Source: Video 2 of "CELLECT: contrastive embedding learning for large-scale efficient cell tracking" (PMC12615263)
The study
The authors present CELLECT, a deep-learning method that finds cell centres in 3D time-lapse images and links them over time, including through divisions. It is trained on sparse cell-centre annotations. They compare it with other trackers, including linajea.

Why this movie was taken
It sets the two trackers side by side on a developing C. elegans embryo with labelled nuclei. The images are probably from the public mskcc-confocal dataset (confocal; strain and fluorophore not given); CELLECT was trained on sequence 3 of that dataset, but which sequence is shown is not stated. Left: maximum intensity projection of the raw images (grey). Middle: CELLECT output. Right: linajea output. Each has a main XY view and narrow side views (labelled XZ and YZ in the tracking panels). Spots are detected cells; colours mark lineages seeded by 4 initial cells (red, blue, green, yellow). White spots are not explained. Each tracking panel has its own frame counter; progress bars run 0 to 200. Printed video time runs from 1 to 250 min (200 frames, about 1.25 min apart); processing time is printed separately, in seconds. Scale bar 10 µm.

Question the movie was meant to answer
How do the two methods compare in tracking the embryo's cells and in processing time?

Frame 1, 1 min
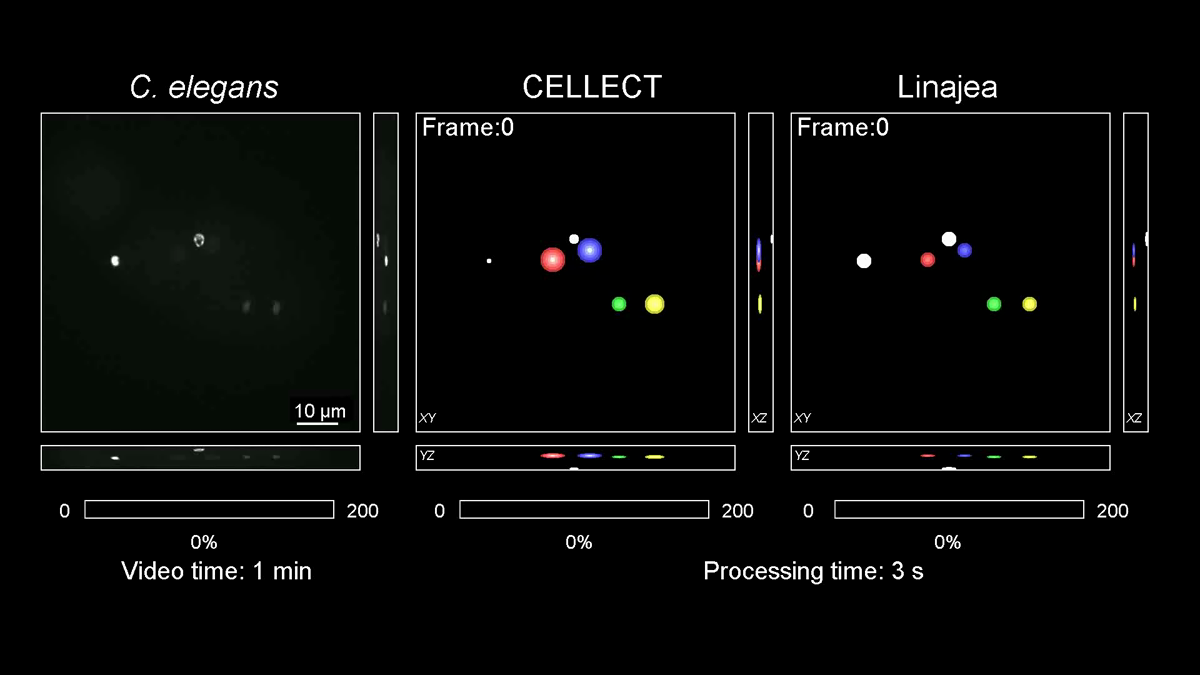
The system is an early *C. elegans* embryo, in which a nearly invariant programme of cleavages gives each cell a predictable fate. The zygote divides unequally into a larger anterior AB cell and a smaller posterior P1. AB's descendants normally divide almost in step, while the P1-derived lineages cycle more slowly and at different rates. Labelled nuclei turn this programme into a family tree, and the experiment asks whether CELLECT and linajea can follow each nucleus through every division as the cells become smaller and crowded.

The embryo is now at about the four-cell stage, since both methods begin with four lineage founders. Two of them form a close pair of small, compact nuclei, elongated side by side in the raw image, as expected of sister chromatin masses just separated in late anaphase or telophase. They are probably EMS and P2, newly born from P1. The other pair is barely detectable in the raw projection and would be ABa and ABp, whose chromatin has probably decondensed into larger interphase nuclei, because AB normally divides a few minutes before P1.

The two much brighter bodies outside the four lineages are probably polar bodies, the condensed chromatin discarded at meiosis. If so, they are not embryonic cells and should not divide.

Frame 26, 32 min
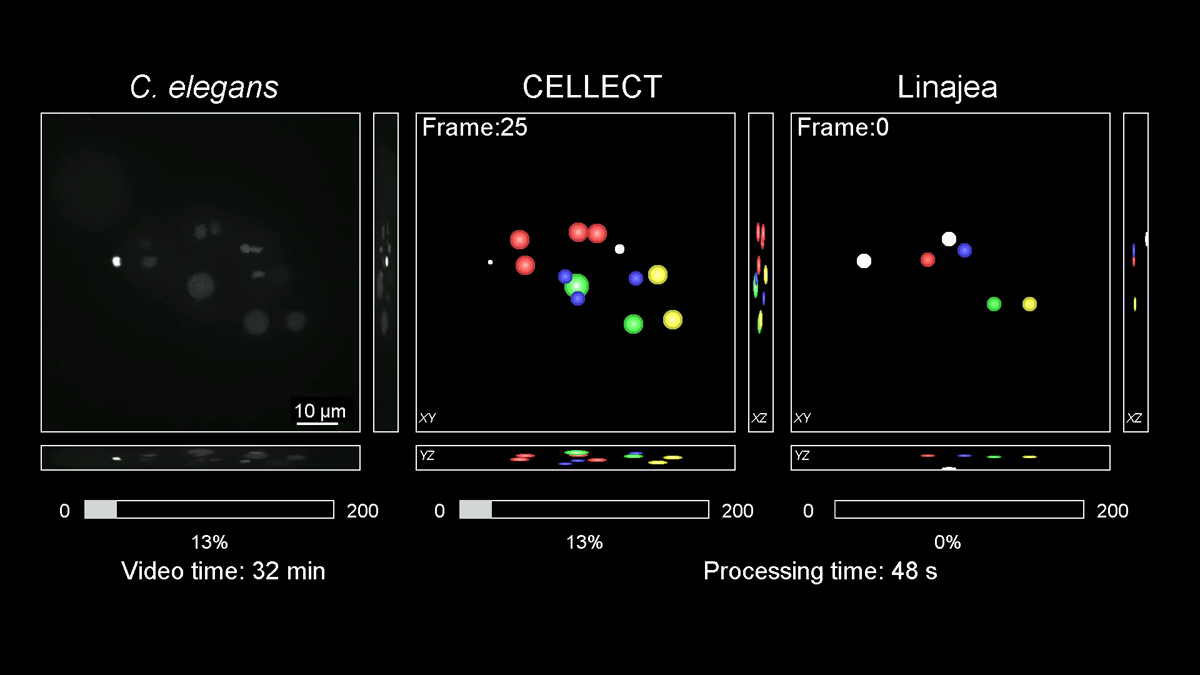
The embryo has gone from 4 to probably 12 cells, in the staggered order set by each lineage's own cell-cycle clock. The two AB-lineage nuclei entered prophase together, with grainy chromatin at 11 min, and divided by 16 min. The green-lineage cell then formed a metaphase plate and divided by 19 min, followed by the yellow one at 22 min, supporting their identities as EMS and P2. Their daughters would be MS and E, and C and P3.

The blue cell's first two daughters lie at clearly different depths, and one shifts anteriorly, as ABpl does when left-right asymmetry is established in other embryos. All four AB granddaughter-generation cells then divided about 16 min after their parents, while the EMS and P2 daughters stayed in interphase.

Neither presumed polar body has divided, but the inner one dims to less than half its starting brightness by 25 min and looks like a hollow ring for much of the interval, while the outer one stays intense. In other embryos an AB cell engulfs the second polar body about 5 min after the four-cell stage (PMC11581207), so this could be the start of its breakdown.

CELLECT shows 11 cells: one newly born blue-lineage nucleus is probably missed where its condensed chromatin touches the inner body. Linajea remains at frame 0 after 48 s of processing.

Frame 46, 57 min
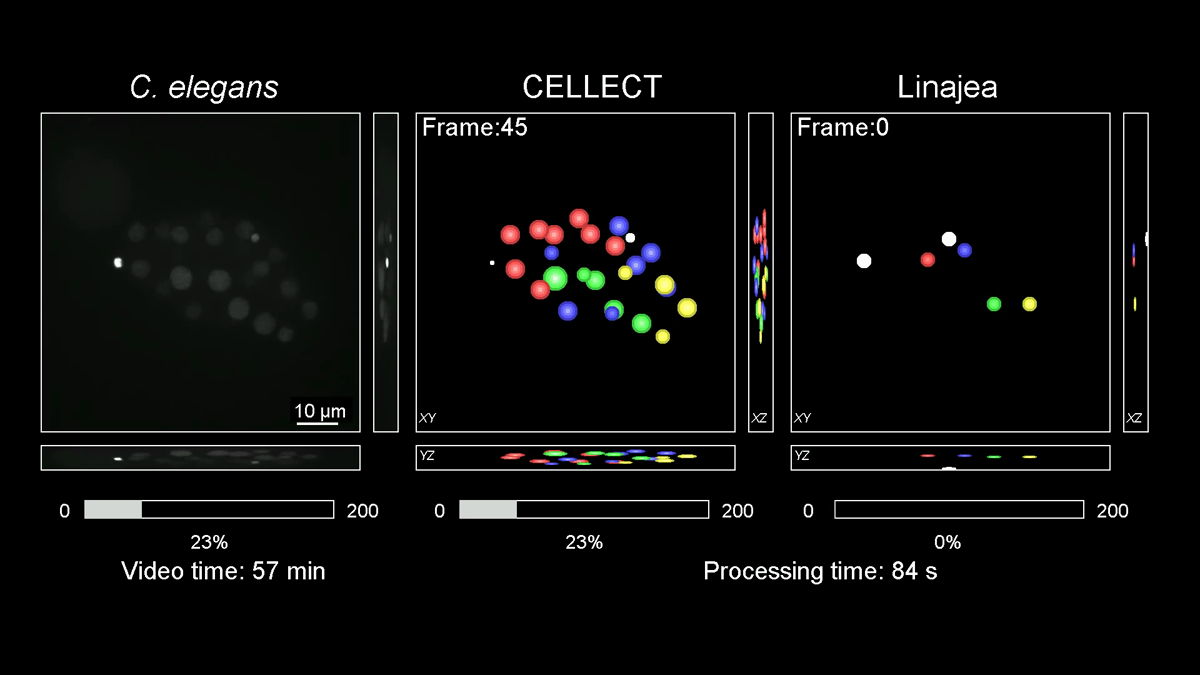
The embryo has doubled from 12 to probably 24 cells, with each lineage again dividing on its own schedule. MS went first: at 36 min its chromosomes formed a bright metaphase plate while E, the gut founder, was still in grainy prophase. By 41 min both had divided. C followed by 45 min, and P3, the germline cell, only by 53 min, probably producing D and P4. This order supports the earlier identities.

The eight AB nuclei mostly condensed together at 48 min and had divided by 53 min, about 20 min after their previous round, so their near-synchrony persists. By 57 min most nuclei are smooth and round again, back in interphase.

CELLECT's total of 24 fits 16 AB, 2 MS, 2 E, 2 C, D and P4, but it shows seven blue and five green cells. The small extra green nucleus takes the place of one of two daughters of a dividing blue-lineage cell during the AB round, so it is probably a blue-lineage daughter linked to the wrong parent. Linajea remains at frame 0 after 84 s.

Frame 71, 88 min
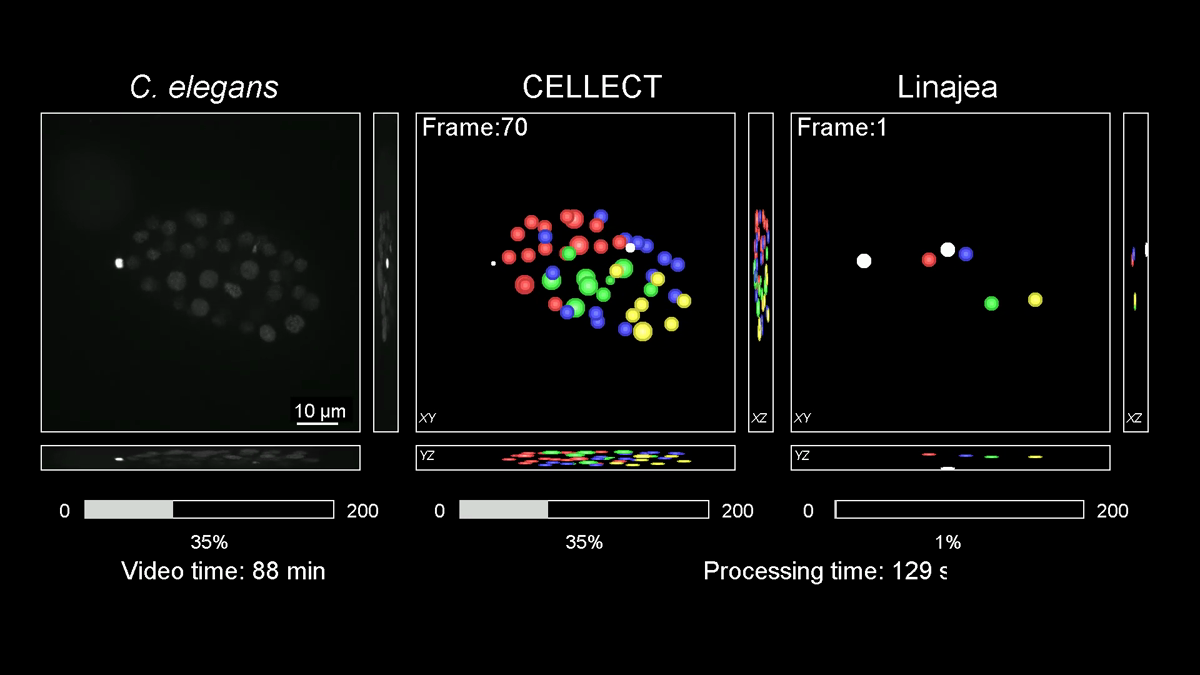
The embryo has gone from 24 to roughly 45 cells, with lineage clocks further apart. The two MS daughters divided together near 62 min, when two bright chromosome bars appeared and their tracked cells became four. C's daughters followed between 67 and 73 min. The AB nuclei then turned grainy in prophase at 78 min and divided almost together around 83 min, probably making 32. That round came about 32 min after the last, against about 20 before, so the AB cycle is lengthening.

The two presumed E daughters skipped these rounds. Both moved inward from the embryo's edge, by about 6 and 7 µm in projection, probably as gut precursors ingress at gastrulation, though depth is not resolved. By 88 min one has condensed its chromosomes for its first division since ingressing.

The inner presumed polar body also starts to go: its compact, round shape is lost from about 83 min, and by 88 min it is a smaller, irregular fragment. The outer one is unchanged.

The suspected mislinked green lineage gained a cell during the AB round, supporting its AB origin. A seventh yellow cell lacks an obvious mitotic figure, so it remains uncertain. Linajea has reached only frame 1 after 129 s, against CELLECT's 70.

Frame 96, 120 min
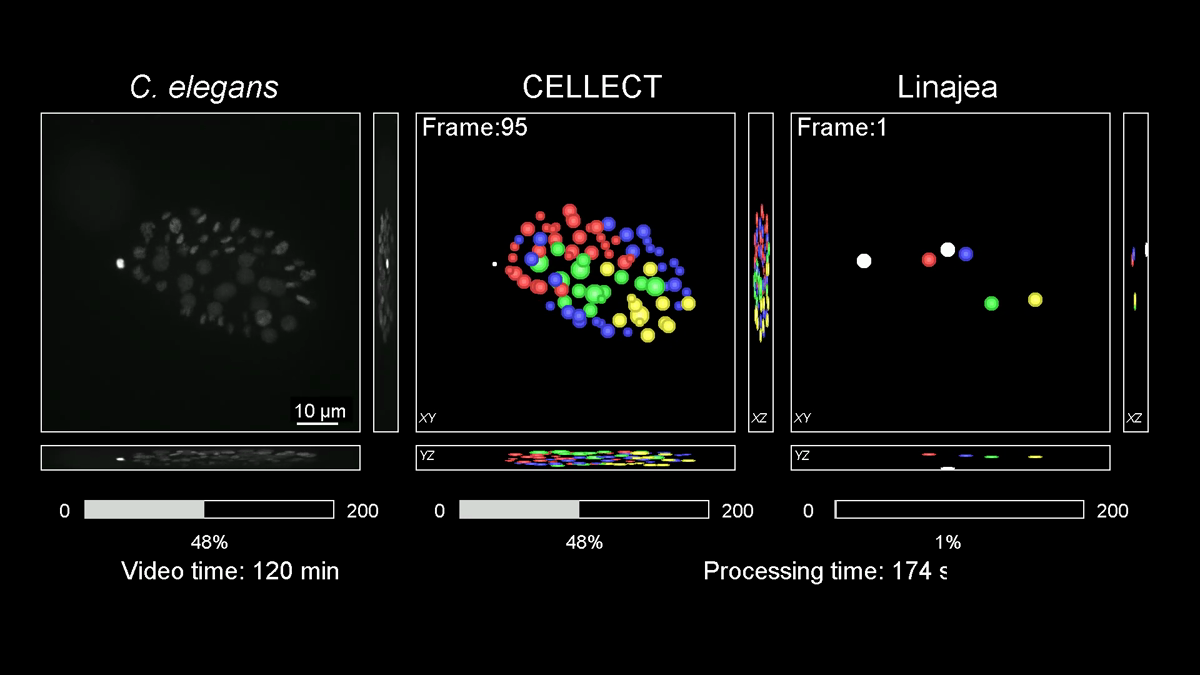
The embryo works through its slower lineages in turn, pauses, then enters its next large AB round. The two presumed E daughters divide together near 90 min, now lying inside the embryo. A posterior yellow-lineage nucleus forms chromosome bars at 91–93 min, probably D dividing, and four central green-lineage nuclei follow at 93–101 min, fitting the four MS cells becoming eight. Fainter posterior bars and new small yellow cells at about 108–113 min may be C dividing. D's bright, grainy neighbour stays single throughout. That would be P4, the slow-cycling germline precursor; P4 and D are the most asynchronous sister pair in other embryos, perhaps because germline transcription starts late (PMC4501849).

Nuclei are mostly smooth at 103–110 min, grainy at 115, and by 120 min bars and close pairs fill the AB territories while central nuclei stay round. This round comes about 37 min after the last, so the AB cycle keeps lengthening. If completed, with C also at eight, about 87 cells are expected.

The inner presumed polar body is only a tiny dot at 95–98 min and cannot be seen as a separate body after that. In other embryos the histone label of the engulfed second polar body vanishes about 86 min after engulfment (PMC11581207), which fits; CELLECT still marks a spot there until about 111 min.

Linajea remains at frame 1 after 174 s, CELLECT at 95.

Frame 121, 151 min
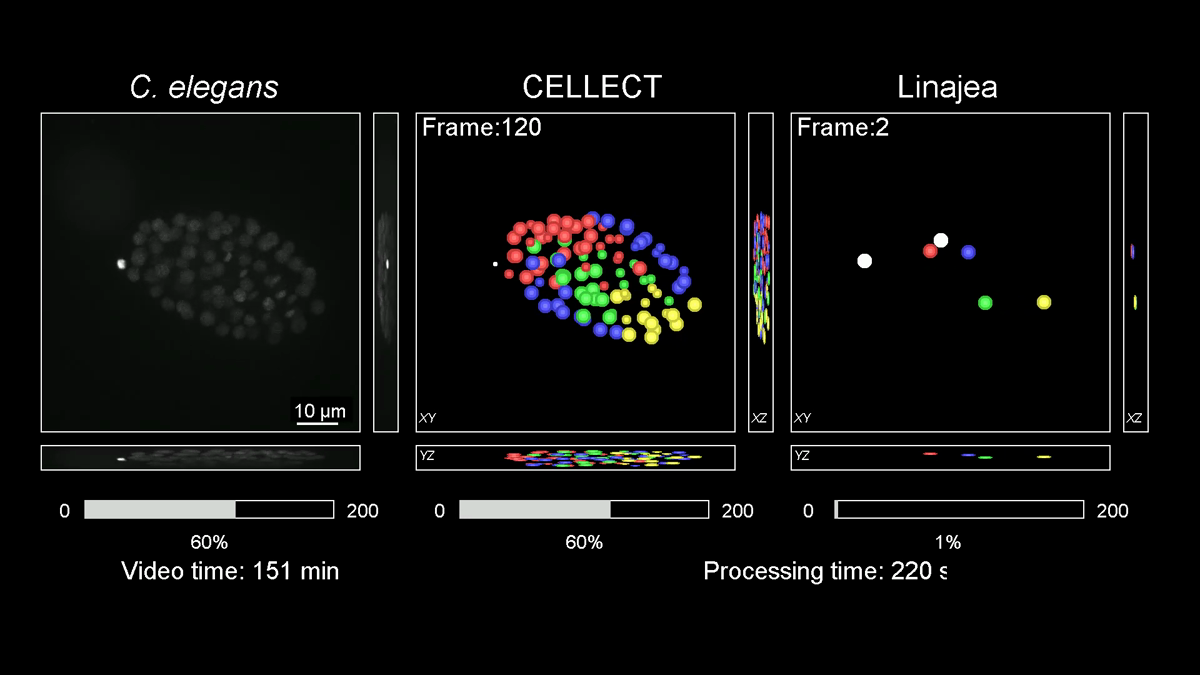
The embryo completes its AB round, probably reaching 64 AB cells, and mitosis then passes to the slower inner and posterior lineages. The crowded chromosome bars of 120 min have become smooth, round interphase nuclei by 125 min. Most AB nuclei still look that way at 151 min, so the AB pause has now lasted about half an hour.

The presumed P4 nucleus stays bright and grainy through 130 min, forms a compact plate at 136 min and separates into two chromosome masses at 138–140 min. So P4 has divided, presumably into Z2 and Z3, some 85 min after its birth, against about 40 min for its sister D. Both daughters re-form nuclei about 1.5 times as bright as their neighbours and stay that way to 151 min. In other embryos these germline precursors then remain undivided until after hatching.

About eight central cells divide in a staggered series between 130 and 141 min, first four, then two, then two more. These are probably the eight MS cells becoming 16, about 40 min after their last round. The condensed figures at 145–151 min lie more posteriorly, near green- and yellow-lineage cells, and could be E, C or D divisions; the projection cannot separate them.

The outer presumed polar body remains undivided. Linajea is at frame 2 after 220 s, CELLECT at 120.

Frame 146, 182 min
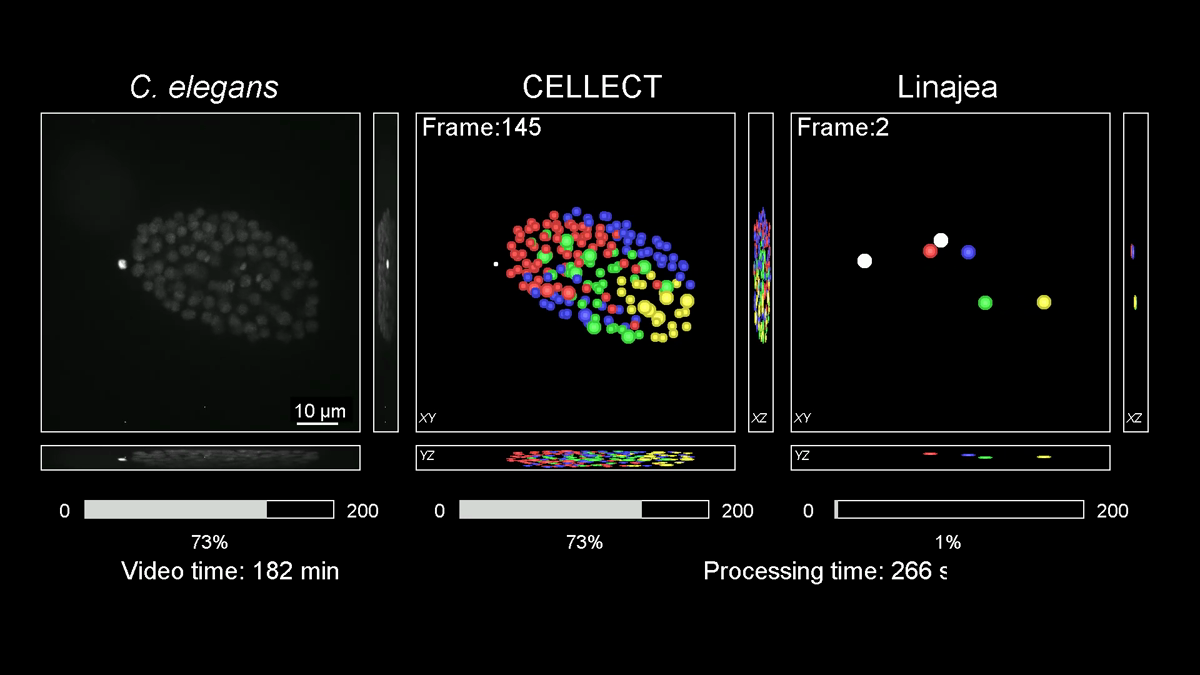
The embryo carries out its next large AB round, which probably takes that lineage from 64 to 128 cells, and AB synchrony is now loosening. A few chromosome bars appear at 156 min, many line the flanks and interior by 161 min, and the most anterior ABa-territory nuclei are still condensed at 172 min. The previous round peaked near 120 min, so the AB cycle has lengthened again, to roughly 40–45 min. Sublineages have probably begun to run their own clocks as zygotic programmes take over timing.

Condensed figures at the posterior end at 177 min, where CELLECT gains small yellow cells, are probably C-lineage divisions. By 182 min most nuclei are smooth, visibly smaller and tightly packed in an embryo that has not grown, as expected of cleavage.

Red-lineage cells now lie scattered among posterior cells; ABa descendants are mostly anterior in other embryos, so some may be mislinked. The outer presumed polar body stays undivided. Linajea remains at frame 2 after 266 s, CELLECT at 145.

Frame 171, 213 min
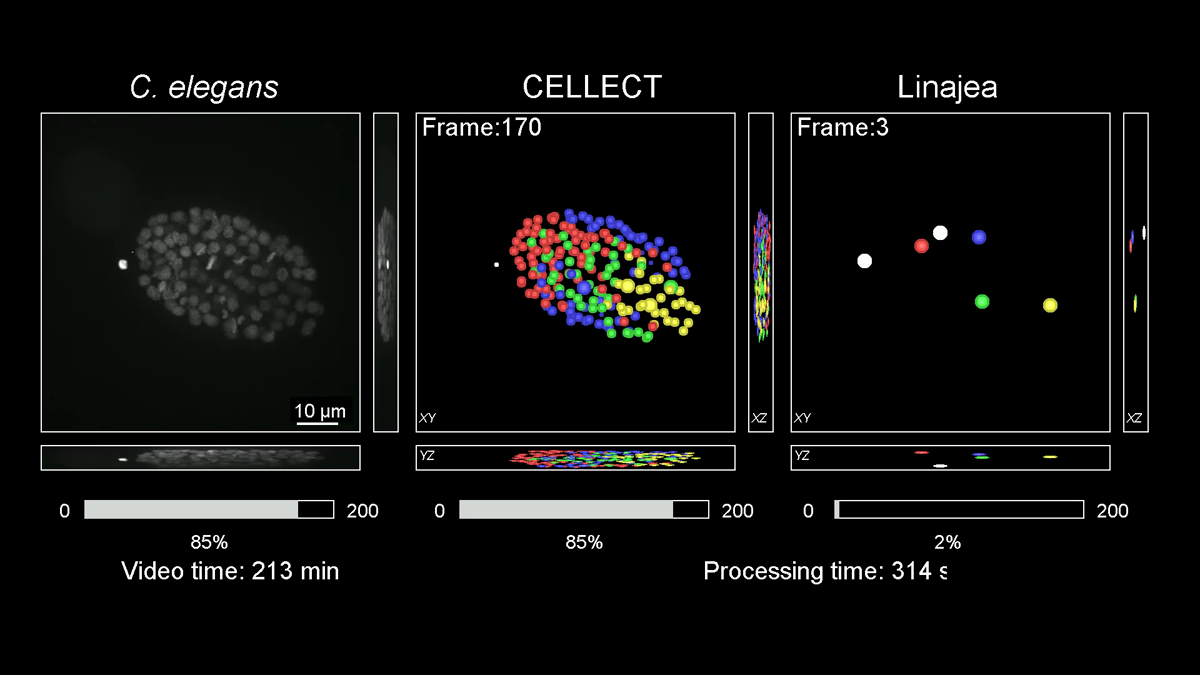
The embryo passes through another pause in AB division, then begins what is probably the next AB round, from 128 toward 256 cells. Most nuclei stay smooth and round from 187 to 203 min. Chromosome bars appear in the anterior interior at about 205 min and multiply through 213 min, while many anterior nuclei turn brighter and grainier, as expected of prophase condensation. The last round peaked near 162 min and this one is still building after 50 min, so the AB cycle has lengthened again. Some central bars could instead be MS cells, because the projection stacks lineages.

The slower lineages keep dividing during the pause. A few interior cells form bars between 183 and 188 min, and one large posterior nucleus among the yellow-lineage cells condenses into clumps by 187 min, lines up as a plate at 188 min and separates into two by 190–192 min. Its position fits C or D, but the projection cannot decide between them.

Red-lineage cells remain scattered posteriorly, so the suspected mislinks are unresolved. The outer presumed polar body still has not divided. Linajea is at frame 3 after 314 s, still showing the four founders, against CELLECT's 170.

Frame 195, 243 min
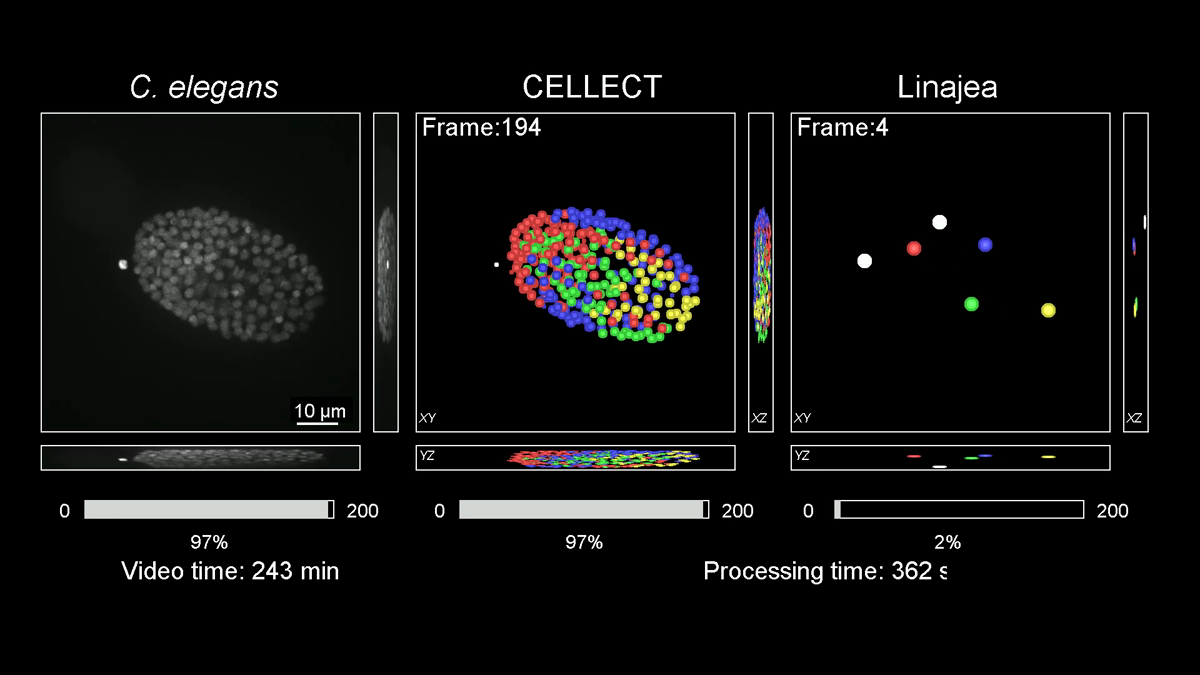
The embryo carries through its next large AB round, probably taking that lineage from 128 to about 256 cells, and its timing is now spread out. Chromosome bars that began in the interior fill the anterior half at 218 min, dominate the flanks by 223, and still line the anterior and posterior edges at 233. By 238–243 min nearly all nuclei are round again. AB rounds once passed within about 5 min, but this one lasts some 25, as expected when sublineages keep their own clocks. Its peak near 220 min falls almost 60 min after the last, so the AB cycle has lengthened once more.

One of the last cells to divide, on a flank, holds its chromosomes in a bright plate from about 231 to 237 min, longer than the two or three minutes usual here, before they separate at 238–240 min.

Smaller nuclei now crowd the anterior especially, while the embryo keeps its oval outline and shows no elongation. In other embryos, many cells soon slow or stop dividing and begin differentiating and shaping the body.

Red-lineage cells remain scattered posteriorly. The outer presumed polar body stays undivided. Linajea reaches frame 4 after 362 s, CELLECT 194.

